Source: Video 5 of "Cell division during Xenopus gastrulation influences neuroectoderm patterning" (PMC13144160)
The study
The authors ask what part cell division plays in forming the neural plate and dorsal mesoderm of Xenopus laevis, using DNA-synthesis inhibitors and live imaging of nuclei.

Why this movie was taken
It films a Keller 'sandwich' explant, with no inhibitor mentioned: dorsal marginal regions of two early gastrulae (stage 10) joined with deep cells inside and epithelial cells outside. It contains involuting marginal zone (prospective notochord, somites and an endodermal epithelial layer) and non-involuting marginal zone (ectoderm). The frames carry no labels saying which part is which. Embryos are transgenic for CMV:hist2h2be-GFP and CMV:mRFP; the single greyscale panel should be histone-GFP, marking nuclei and chromosomes. Light-sheet microscope, 20x, 3 µm between planes. The legend gives stage 10.5 to 15, animal pole up, vegetal pole down, but part of it seems copied from another video. The methods give one image every 3 min for 10 h; whether this 120-frame file keeps that spacing is unsure. No clock or scale bar is visible.

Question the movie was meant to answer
How do the explant and its nuclei change over time, and where and at what angles do cells divide in its different regions?

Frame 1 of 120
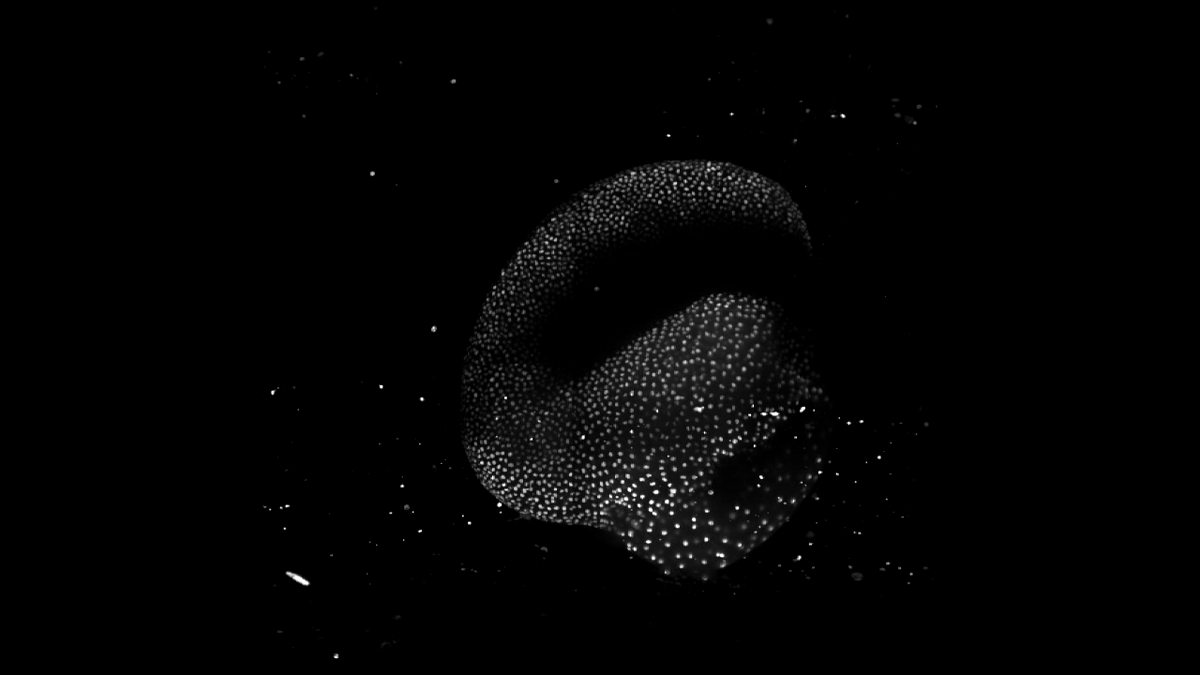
A Keller sandwich isolates the tissue that builds the frog's dorsal axis: deep cells of two gastrulae face each other inside two epithelial sheets. In such explants, involuting marginal zone cells normally intercalate mediolaterally, so prospective notochord and somite narrow and lengthen (convergent extension), and the neural ectoderm next to them extends too. Extension pushes the explant into a longer shape without traction on outside tissue. Division adds another ingredient: it makes more, smaller cells, and spindle angle decides along which axis daughters are placed. Histone-GFP reports this because chromatin condenses into compact plates and then separates into paired sets.

At the start, the explant is still broad, with no narrow extension yet. Nuclei are small and tightly packed in the curved upper band and the lower-left lobe, and become larger, brighter and widely spaced toward the lower tip. Because vegetal cells are large and yolky in Xenopus, the sparse end is probably the vegetal, endodermal epithelial part, and the dense band probably ectoderm, which fits the stated animal-up orientation; the boundary between them cannot be placed. Most nuclei are round and evenly labelled, as in interphase. A few bright elongated or paired signals could be mitotic, but one frame cannot separate them from debris. The dark hollow beneath the band is probably a fold or out-of-view surface, not tissue lacking nuclei.

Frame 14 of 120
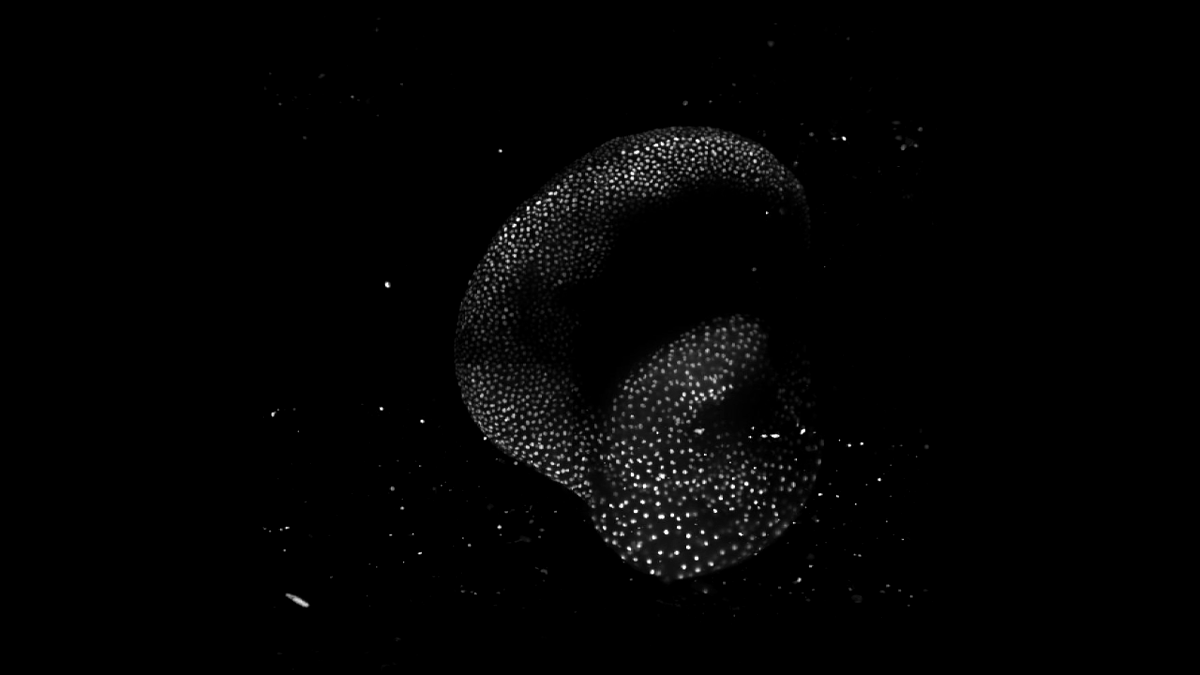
The explant is separating into two mechanically distinct parts. The continuous slope from small, dense nuclei to large, sparse ones has become a sharp groove, clearest from about frame 10, with an indented neck on the outer margin. The sparse-nuclei part rounds into a compact lobe while the dense band arches away from it, lengthening the whole explant by about a tenth.

Several processes could drive this: wound-edge contraction and rounding, differences in tissue tension or adhesion, or early convergence in the marginal zone, which in other Keller explants narrows this region. No narrow extension has formed, so I would not call this convergent extension yet. The lobe's dark pit also shifts and its rim nuclei bunch together, suggesting that its surface is bending or rolling.

Faint nuclei now appear along the hollow's inner flank, supporting the out-of-view surface reading. The groove does mark a nuclear-density boundary, though not necessarily the involuting/non-involuting limit. Where nuclei are well spaced, a division can be followed: near frame 13 a nucleus in the upper lobe, close to the groove, condenses into a small plate and is replaced by two daughters. The dense band is too crowded for that, so division there stays unread.

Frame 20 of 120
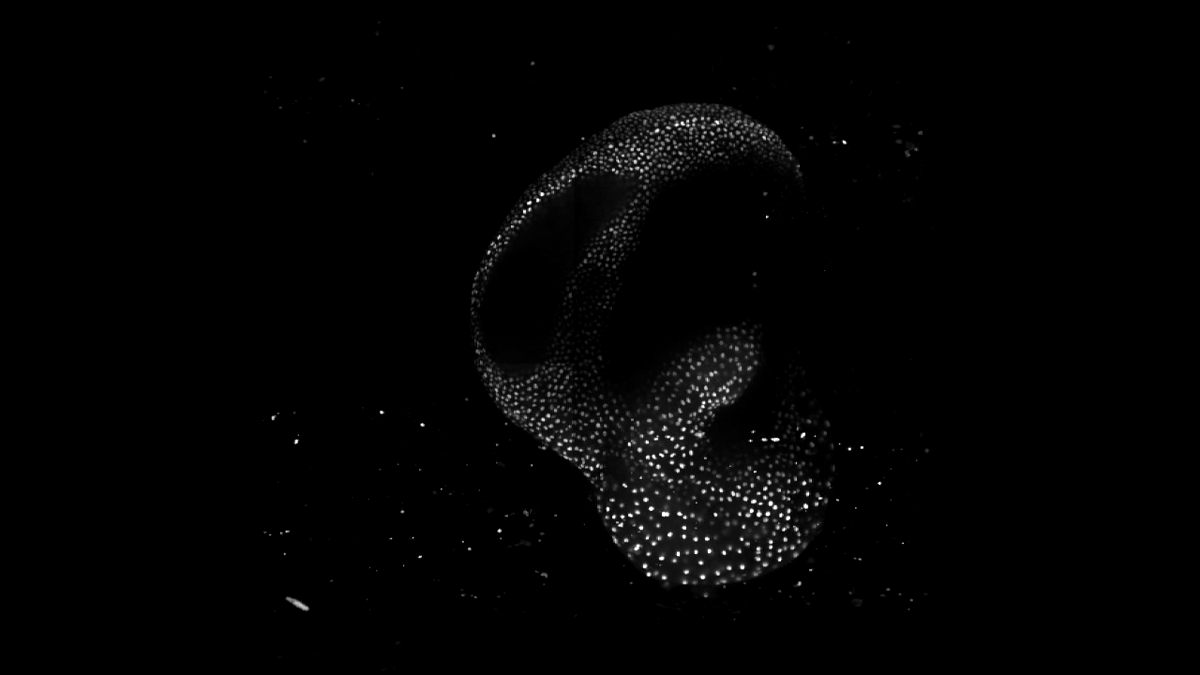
The dense, probably ectodermal sheet is most likely bulging or tilting toward the objective, carrying its crest out of the imaged depth. Its nuclei dim first, then between about frames 17 and 19 an oval without nuclei opens along the crest, leaving intact rows on both flanks. The oval has straight, tile-like edges, so I read it as clipped imaging rather than a tear or mass cell death. The inner flank also shifts into the hollow and shows more nuclei, suggesting that the whole band is rolling. Continued bending of the sandwich, or fluid collecting between its layers, could lift it; nuclei alone cannot tell these apart.

The explant lengthens slightly, as the animal arch and vegetal lobe move apart. Within the lobe, the pit deepens to a sharp notch while the flap beside it narrows, consistent with inward folding. The groove I called sharp has softened, with nuclei now running across the neck, so it was probably a fold rather than a fixed tissue boundary. While the tissue tilts this fast I can follow no nucleus convincingly through separation, so division is unread in this interval.

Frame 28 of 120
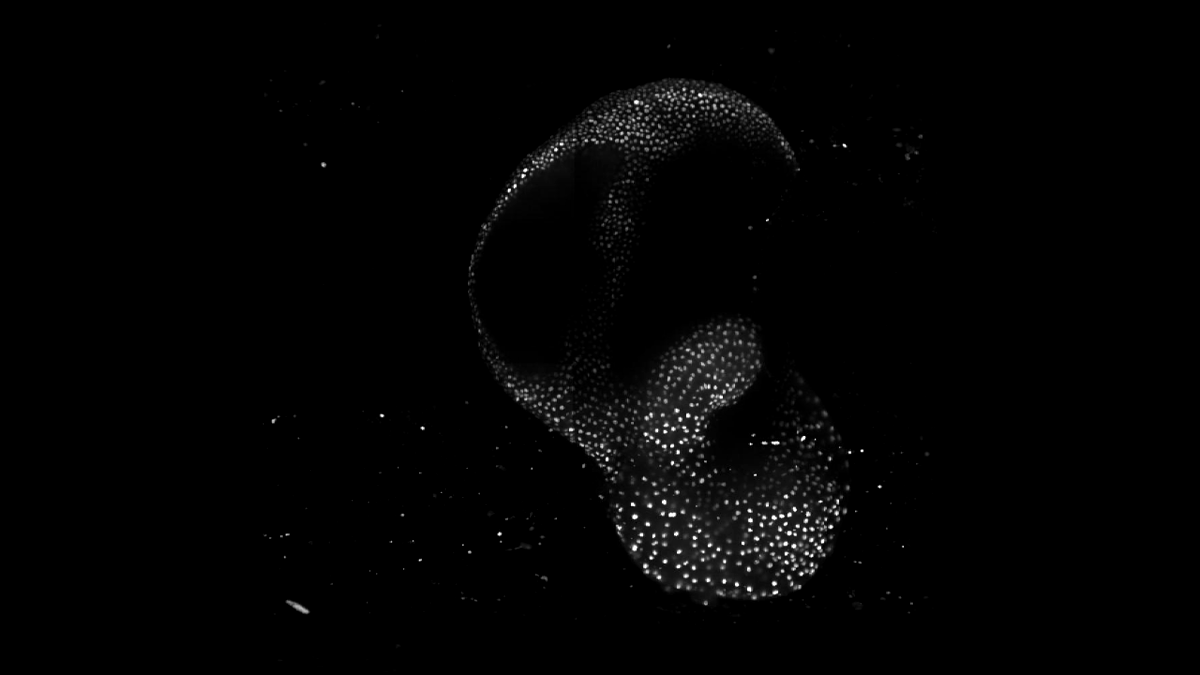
The dense, probably ectodermal part keeps bulging while the sparse-nuclei lobe moves away from it, so the explant becomes about 6-7% longer. The animal crest accounts for roughly three quarters of this, advancing steadily rather than in a jump. The nucleus-free oval widens as the outer flank thins to a rim and the inner flank narrows, its lower nuclei fading. Its tile-like edges stay largely fixed while the tissue moves, strengthening the clipped-imaging reading. Fluid inside the sandwich, or continued bending, could raise such a dome; neither is shown directly.

The flap beside the lobe's pit rounds into a smooth knob, so my earlier "narrowing" was not a lasting trend; a free edge rounding up or curling would explain this. The neck still carries continuous nuclei and narrows only slightly. That could be early convergence, but bulging and tilting can lengthen the outline without intercalation, and no distinct narrow extension has emerged.

Cells are dividing where the neck meets the lobe. At frame 23 a nucleus there, first flattened into a bar, has split into two daughters that move apart, and a probable second split two frames earlier lies close by. Both pairs lie within about 25° of the neck's length, and another probable pair appears in the knob. Two or three divisions are too few to call oriented.

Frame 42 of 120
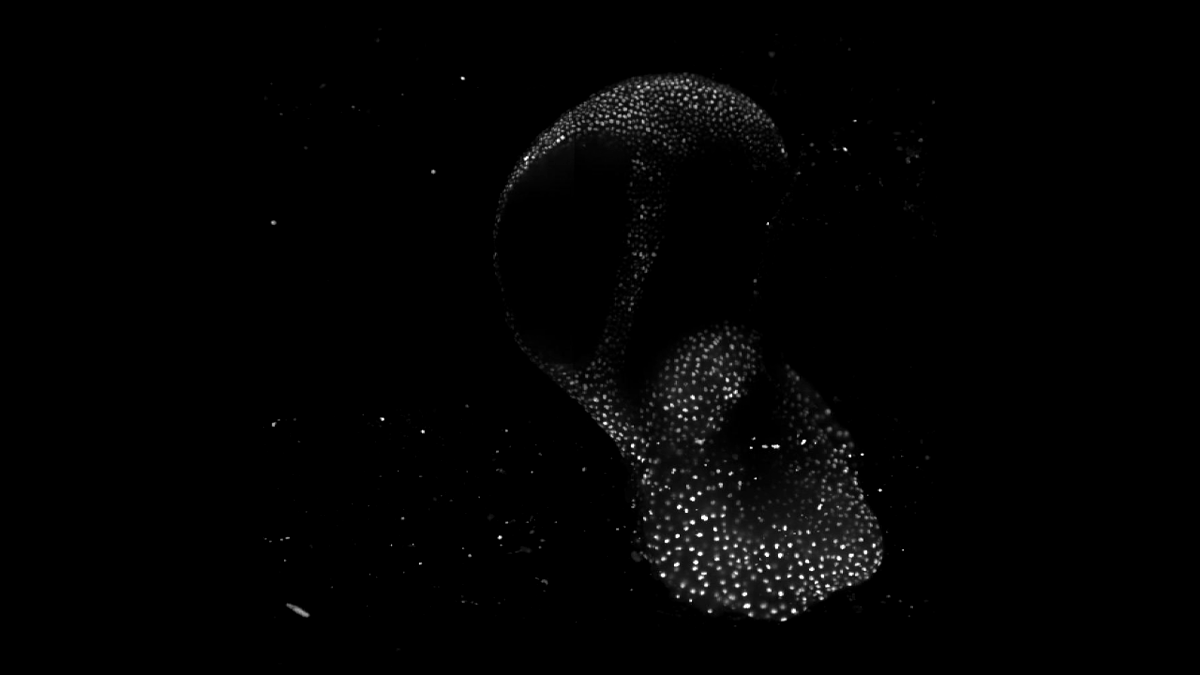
The marginal tissue joining the two parts is now narrowing while the explant lengthens, the first change here that has the geometry of convergent extension. The outer flank of the dense, probably ectodermal sheet swings inward, faster after about frame 35, and the neck shrinks to a slim, nucleus-packed bridge. The animal crest stalls around frame 33, so most further lengthening comes from the vegetal lobe moving away. Nuclei followed through the neck draw together across it by about a quarter and spread lengthwise by about a seventh. They lose apparent area as they do so, and the inner flank shifts the same way as the outer one, so rolling of the dome explains part of it. Mediolateral intercalation would give this pattern, but I cannot see neighbours exchange, so it remains a guess.

The lobe stops being round: from about frame 37 it pushes out a blunt corner on the side away from the neck, and the nuclei clustered on that side spread apart. Local extension, or a folded edge opening, would do this. The bright row in the pit stays put while tissue moves past, so it is probably debris rather than mitoses. One nucleus in the knob probably divides near frame 41, flattening before a pair replaces it; one event says nothing about orientation.

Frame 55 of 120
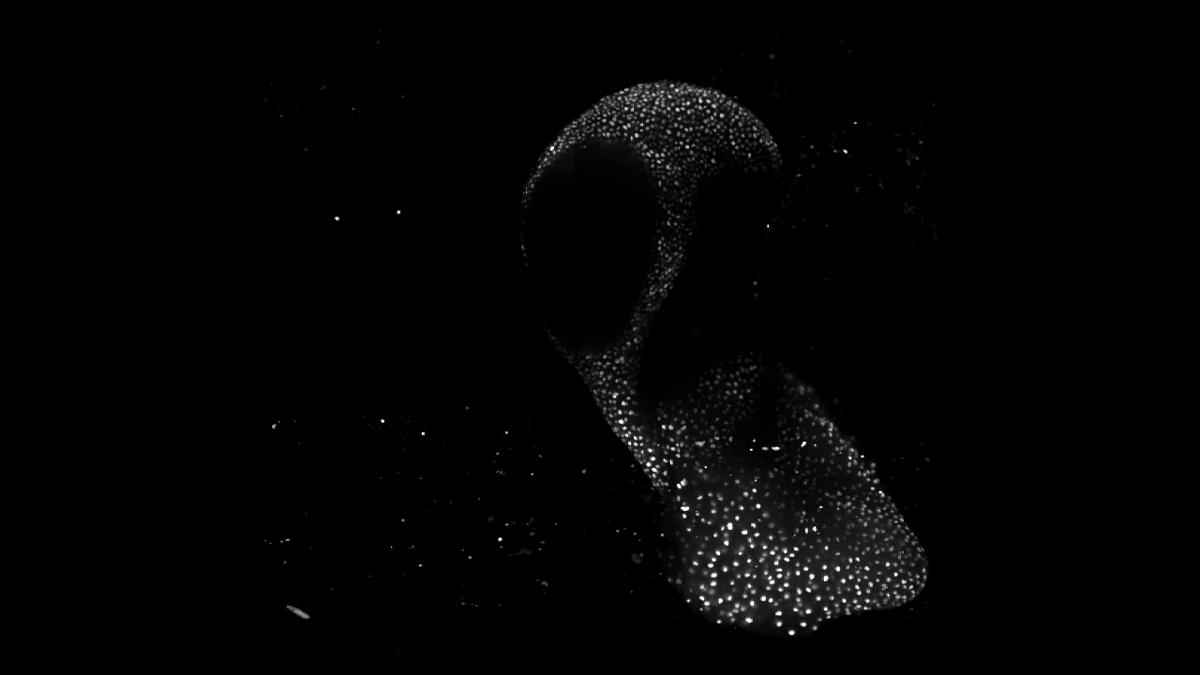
The vegetal lobe is now the part that is elongating. It steadily stretches obliquely away from the neck: nuclei along its free flank spread lengthwise by about a sixth while closing up across it by about an eighth, and the blunt corner becomes a broad prong. This keeps apparent area almost unchanged, as convergent extension would. The prong carries smaller, closer-set nuclei than the tip beside it, so two cell populations probably meet here, perhaps mesoderm-forming marginal zone beside endodermal epithelium. Intercalation could drive such extension, but an opening fold would add length too. Unfolding is clearly happening: the knob sinks and dims while nuclei appear across the pit, so the earlier inward folding has reversed.

The probable ectoderm narrows by about a tenth as its outer flank keeps moving inward, while its crest slips back slightly and the neck lengthens. The inner flank shows more nuclei, favouring continued rolling alongside any convergence. The nucleus-free oval now has a curved edge that shifts with the tissue, so its boundary is not just a fixed tile limit, as I implied earlier.

Divisions are readable in the lobe: nuclei flatten into plates for two or three frames, then part into daughters, twice at frame 43 and once each near 53 and 55. Two pairs separate within about 10° of the lobe's long axis and two about 50° off it, so division is present but not clearly oriented yet.

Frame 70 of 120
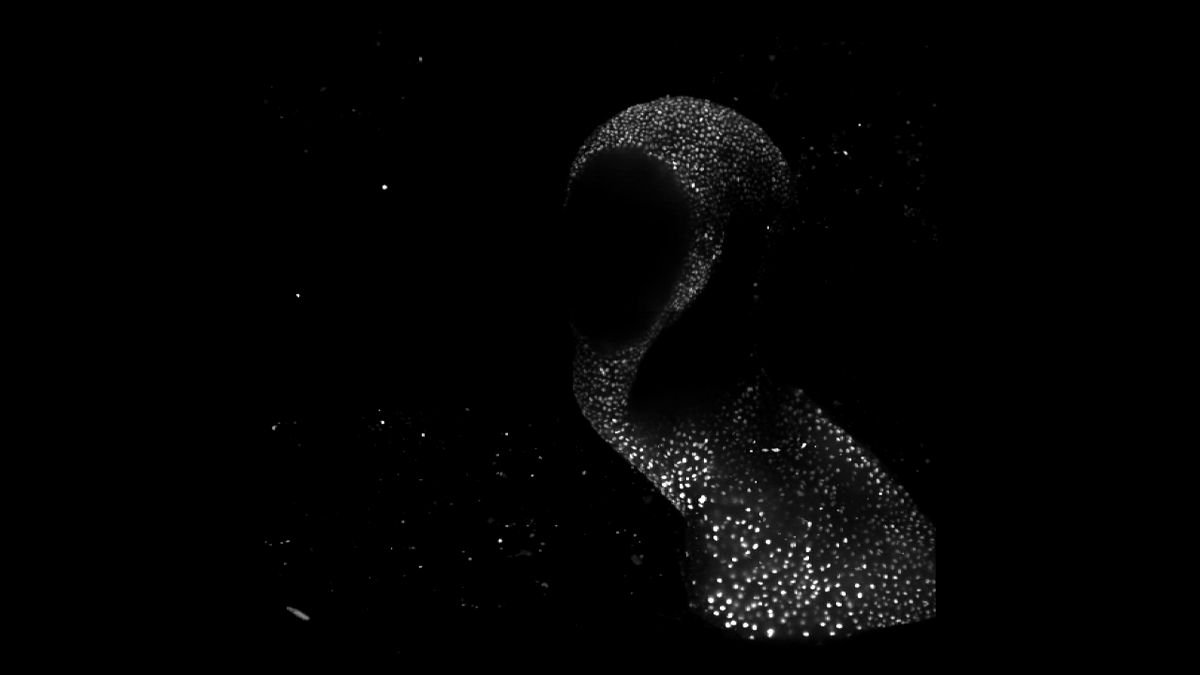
The middle of the explant is now bending as well as lengthening. The neck, nearly straight at frame 55, bows steadily into an elbow while the animal crest slips back toward it and the vegetal prong advances obliquely. Extending marginal tissue between two bulky ends would buckle like this; unequal extension or tension on its two sides would also curve it. The neck's outline holds its width, yet nuclei followed within it spread lengthwise by roughly a third and close up across it by about a sixth, with apparent area kept or slightly gained. That is the geometry of convergent extension, while more tissue rolling into view keeps the outline wide. I see no clear neighbour exchange in the neck, so its cellular cause stays open.

The probable ectoderm narrows by about another 15%, almost entirely because its outer flank moves inward, consistent with convergence, rolling or loss of bulge. Where the neck meets the lobe, bright, close-set nuclei gather into a patch with a sharp edge against dimmer neighbours. Cells may be crowding there, or a fold may be turning a layer toward the objective.

The prong runs out of the field from about frame 60, so its full extension can no longer be measured, but its nuclei still spread along it by about an eighth. Five cells in it visibly divide, near frames 57, 59, 61, 62 and 69. Four pairs separate within about 35° of the prong's axis and one almost straight across it.

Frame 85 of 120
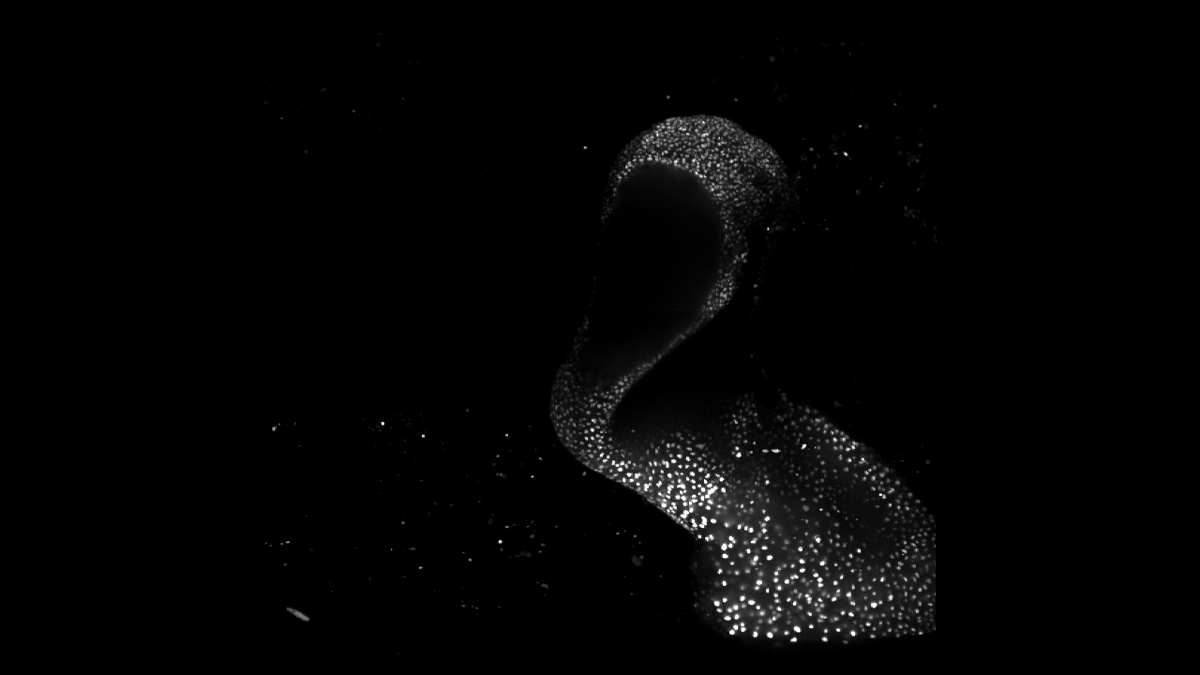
The marginal tissue keeps lengthening while its visible ends come no further apart, so the explant folds more tightly at the elbow. The elbow pushes steadily outward as the animal crest slips back toward it, and the outer margin from elbow to lobe grows by roughly a fifth. The elbow itself does not thin, and its nuclei spread both along and across it, so this fits extension, buckling and turning into view better than simple convergence there.

The lobe is different: its nuclei spread along the prong by about 6% and close up across it by about 7%, and more neighbouring nuclei come apart than an even stretch would separate. That hints at intercalation, although two layers sliding at different depths would look similar.

The probable ectoderm narrows by about another sixth, again through its outer flank, and its smooth crest becomes uneven late on, as a deflating or contracting dome might. Faint nuclei climb from the elbow along the outer margin and almost close the nucleus-free oval, so tissue continues around it. The inner strand thins to a few nuclei across, probably from stretching or turning edge-on.

The patch beside the lobe becomes more crowded as its nuclei close up by about a fifth across it, favouring a fold or real compaction. Crowding alone cannot reveal division, but two prong nuclei clearly split, at frames 81 and 82, and a third probably at 83. All three pairs lie within about 30° of the prong's axis.

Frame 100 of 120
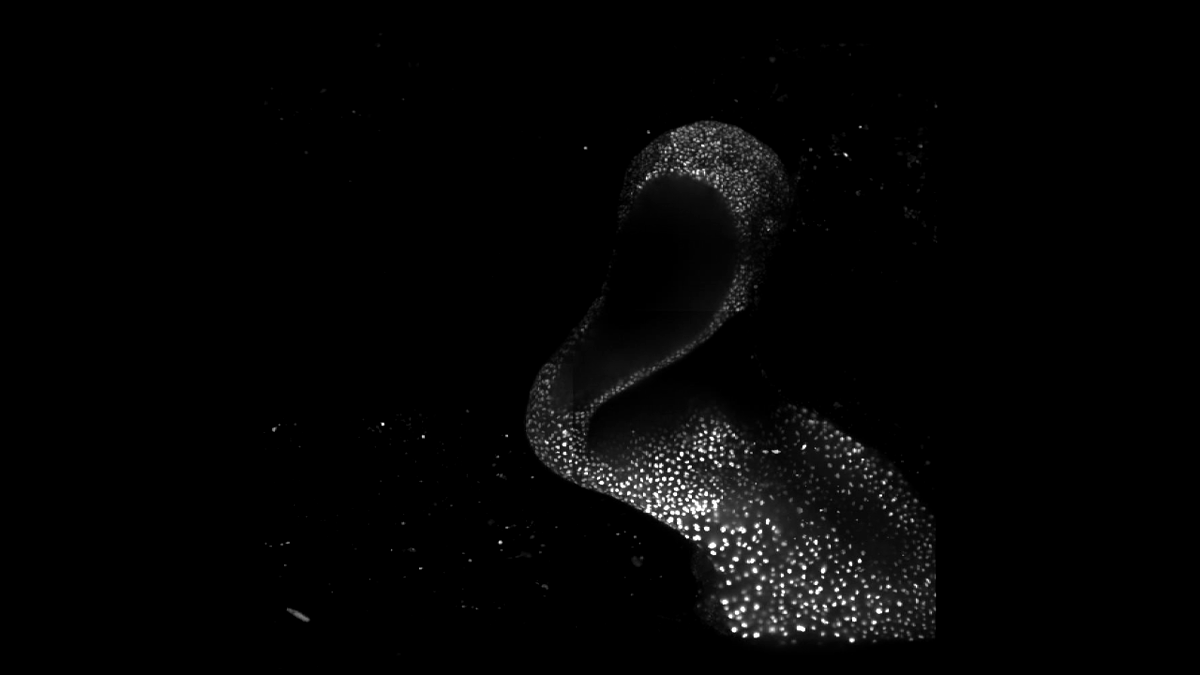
The marginal tissue keeps lengthening and folding between its two bulky ends: the elbow pushes steadily farther outward while the animal crest drops only slightly. The outer margin from elbow to lobe gains roughly a tenth, less than before, and the elbow stays about as wide, so extension with buckling still fits better than simple thinning. In the lobe, nuclei spread along the prong by nearly a tenth and close up across it by a few per cent. Neighbouring nuclei that part there mostly end up lying along that axis, as intercalation would place them, though layers sliding past each other remain possible. The straight edge inside the elbow is probably a tile seam, not a tissue boundary.

The probable ectoderm's outer flank moves inward again and its inner flank now bows the other way, so part of this is the dome shifting rather than converging.

Beside the lobe, a small separate cluster of nuclei moves toward the elbow and merges with the crowded patch by about frame 93, as the patch spreads into the hollow. A layer rolling into view or cells flowing toward the neck could do this. Within the patch, nuclei close up by nearly a fifth across without spreading lengthwise, so it is compacting or tilting. The sharp edge against larger, sparser nuclei persists, favouring two juxtaposed cell populations or layers. More visible nuclei need not mean division, but one prong cell does divide near frame 92, within about 20° of the prong's axis.

